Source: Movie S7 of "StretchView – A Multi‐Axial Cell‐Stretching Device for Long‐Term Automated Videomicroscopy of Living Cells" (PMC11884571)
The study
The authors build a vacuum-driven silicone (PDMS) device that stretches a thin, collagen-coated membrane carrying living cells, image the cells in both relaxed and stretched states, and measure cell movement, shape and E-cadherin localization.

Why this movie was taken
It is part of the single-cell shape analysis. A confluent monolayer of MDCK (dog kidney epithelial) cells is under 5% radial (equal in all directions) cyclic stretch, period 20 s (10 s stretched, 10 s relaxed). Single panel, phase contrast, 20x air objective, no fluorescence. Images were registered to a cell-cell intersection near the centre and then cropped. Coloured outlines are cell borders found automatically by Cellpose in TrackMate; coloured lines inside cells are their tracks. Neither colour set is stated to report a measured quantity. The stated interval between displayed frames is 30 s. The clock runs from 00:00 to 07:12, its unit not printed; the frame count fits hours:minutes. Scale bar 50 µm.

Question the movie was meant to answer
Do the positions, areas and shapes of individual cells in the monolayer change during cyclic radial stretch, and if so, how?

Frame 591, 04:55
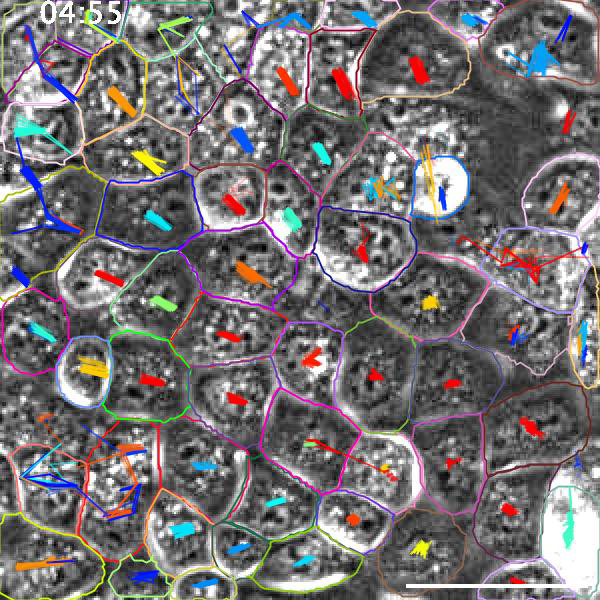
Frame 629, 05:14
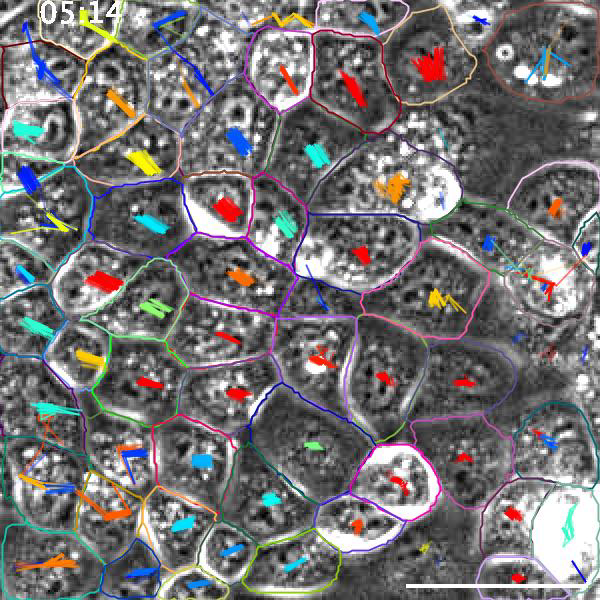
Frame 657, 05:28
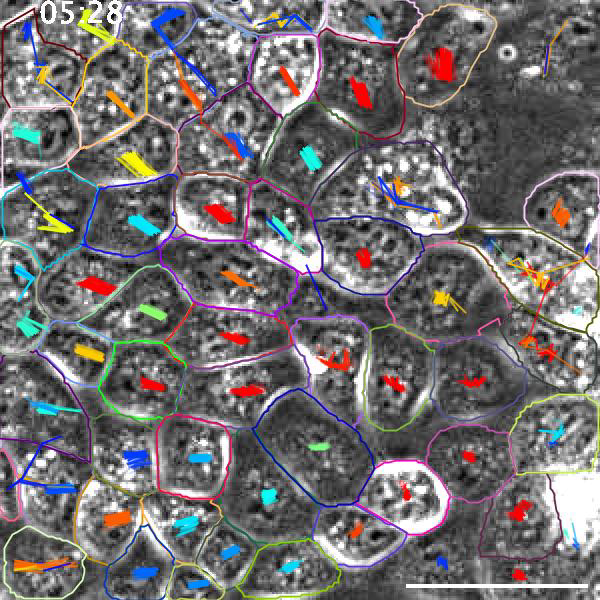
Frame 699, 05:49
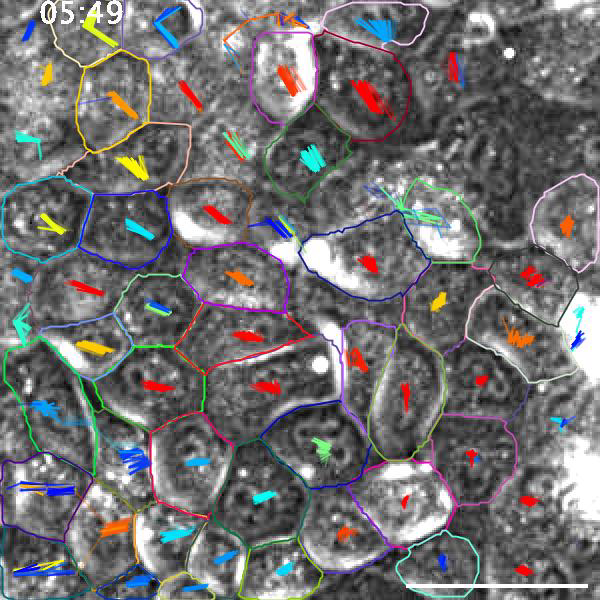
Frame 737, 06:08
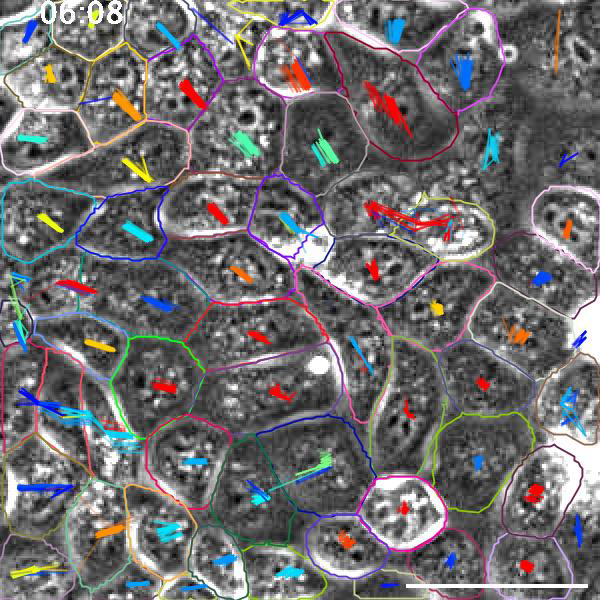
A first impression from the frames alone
A whole region passes from tight polygons to separated ovals with smooth bands between them, then partly recompacts. Seen: before about 04:34 the right-side cells are mostly close-packed polygons. From about 04:55 to 05:46 many become ovals separated by smooth, dark bands, and many automatic outlines fail there. By 06:36 much of the region is polygonal again. The notes treat zones one by one, but the sheet contact sheets suggest a coordinated regional episode. Inference: cell bodies may contract together while thin basal lamellae keep cover, or junctions may transiently loosen, a partial scattering-like state under cyclic stretch. Focus drift near 05:49 could exaggerate the bands, but they are already visible in sharp frames before it.

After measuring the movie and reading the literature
One thin patch opens, not a whole region
In one stretched kidney-cell sheet, a thin patch a little under two cells in size opens where one cell withdraws and is later partly refilled, while the trackable cells around it show no shared shrinking or rounding.

What could not be tested comes first. No membrane or death marker and no unstretched sheet at this resolution are available, so the material in the patch, the fate of the cell and any role of stretch are unproven. This is one event in one field.

The first reader saw a whole region pass from tight polygons to separated ovals and back. Part of this is real. In the upper right a dark, smooth patch appears from about frame 565, peaks near 675 and largely fills by 793. Its largest piece is about 690 um2, under two average cells. Closed-outline coverage of the right half drops from 0.76 to 0.45, partly recovers, then falls again, while the left half is little changed. Focus is not the cause: about one frame is soft.

The regional contraction is not supported. In Movie S6, the same recording with clean contours, 9 of 15 tracked right-half cells grow and 6 shrink, and circularity is evenly split. Smooth strips in the lower right do not significantly follow the patch once the field-wide texture loss is removed (r=0.32, p=0.17). Several results point the other way: raw timing was synchronous, lower-right outline coverage also dips, 5 of 15 cells both shrink and round, and the right rim, where outlines fail, is under-sampled. A weak shared change is therefore not excluded.

In the patch itself, one polygonal cell becomes oval, detaches and dwindles towards the right crop edge. Smooth material lies where it was. A nucleus-like body then moves in and a new cell is outlined by frame 745. I infer withdrawal or loss of a cell with a neighbour spreading over the space.

S6/S7 turn out to be the centre of Movie S2, which carries E-cadherin. Signal falls about 10% in the upper-right box, poor in it from the start, but rises about 38% in the lower right over frames 481-721. That speaks against loss of E-cadherin across the region; at about 2 um per pixel it cannot test individual junctions. The match also fixes the time base: frames are 50 s apart, not 30 s, since 865 steps make S2's 720.83 min. The episode runs from about 8.2 to 11.0 h.

The paper plots shape for only 3.5 h and I found no mention of this event. Neighbours covering a leaving MDCK cell by lamellipodia are known (PMC7810754). What remains is a slow example in a stretched sheet: a minor case of a known kind.

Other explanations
1. Coordinated contraction of cell bodies over the right half: about 10%. For: coverage falls in UR and LR, raw synchrony, 5 of 15 cells shrink and round. Against: 9 of 15 grow, circularity is evenly split, detrended timing r=0.32, p=0.17.
2. Junction loosening or partial scattering: about 7%. For: UR E-cadherin falls about 10%. Against: the UR box is E-cadherin-poor from the start (35.6 AU), and LR rises about 38% over 481-721. Read from a colour scale capped at 150 AU at about 2 um/px, this cannot test single junctions, and total E-cadherin is not adhesion.
3. Focus, illumination or compression artefact: about 5%. Against: a single soft frame, and the patch is also in S2. Texture loss does exaggerate 'smooth' area late in the movie.
4. A real hole to bare membrane, then closure: about 10%. A nucleus-like body moves in, but phase contrast cannot exclude a hole.

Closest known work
Nearest: PMC7810754 (opened by keyword). MDCK neighbours send basal lamellipodia under a leaving cell and seal the site; at low packing density they crawl in with little purse-string. Same: cell loss with neighbours covering the space by thin protrusions. Differs: laser-induced apoptosis, basal sealing in 30 min, no stretch. What is left as new: only a slower, hours-long example in a cyclically stretched sheet, with the cell's fate unknown. PMC13469578 (opened by keyword): simulated spontaneous holes, some with finite lifetime, citing MDCK holes on soft gels; a model, true holes, no cyclic stretch. PMC9395404 (abstract only): stretched MDCK II on PDMS raise cortical contractility; no regional opening described. PMC2860996 and PMC3378620 (abstracts only): stretch and permeability in rat alveolar sheets, other cells.

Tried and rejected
Raw tile synchrony was significant but its null ignored the field-wide texture trend; the detrended version is not. A combined script for S2/S3/S4 matching and stills gave no output, and smoothness was not compared with S3/S4. Whole-field smooth fraction in S2 rises from about 0.03 to 0.048 and stays, with no transient at about 2 um/px; that measure was not shown to detect the visible patch, so it does not count as a negative. S7's multicolour outlines were replaced by S6's magenta ones. Control for circularity: the visibly rounded cell scores 0.81 against a median of about 0.73.

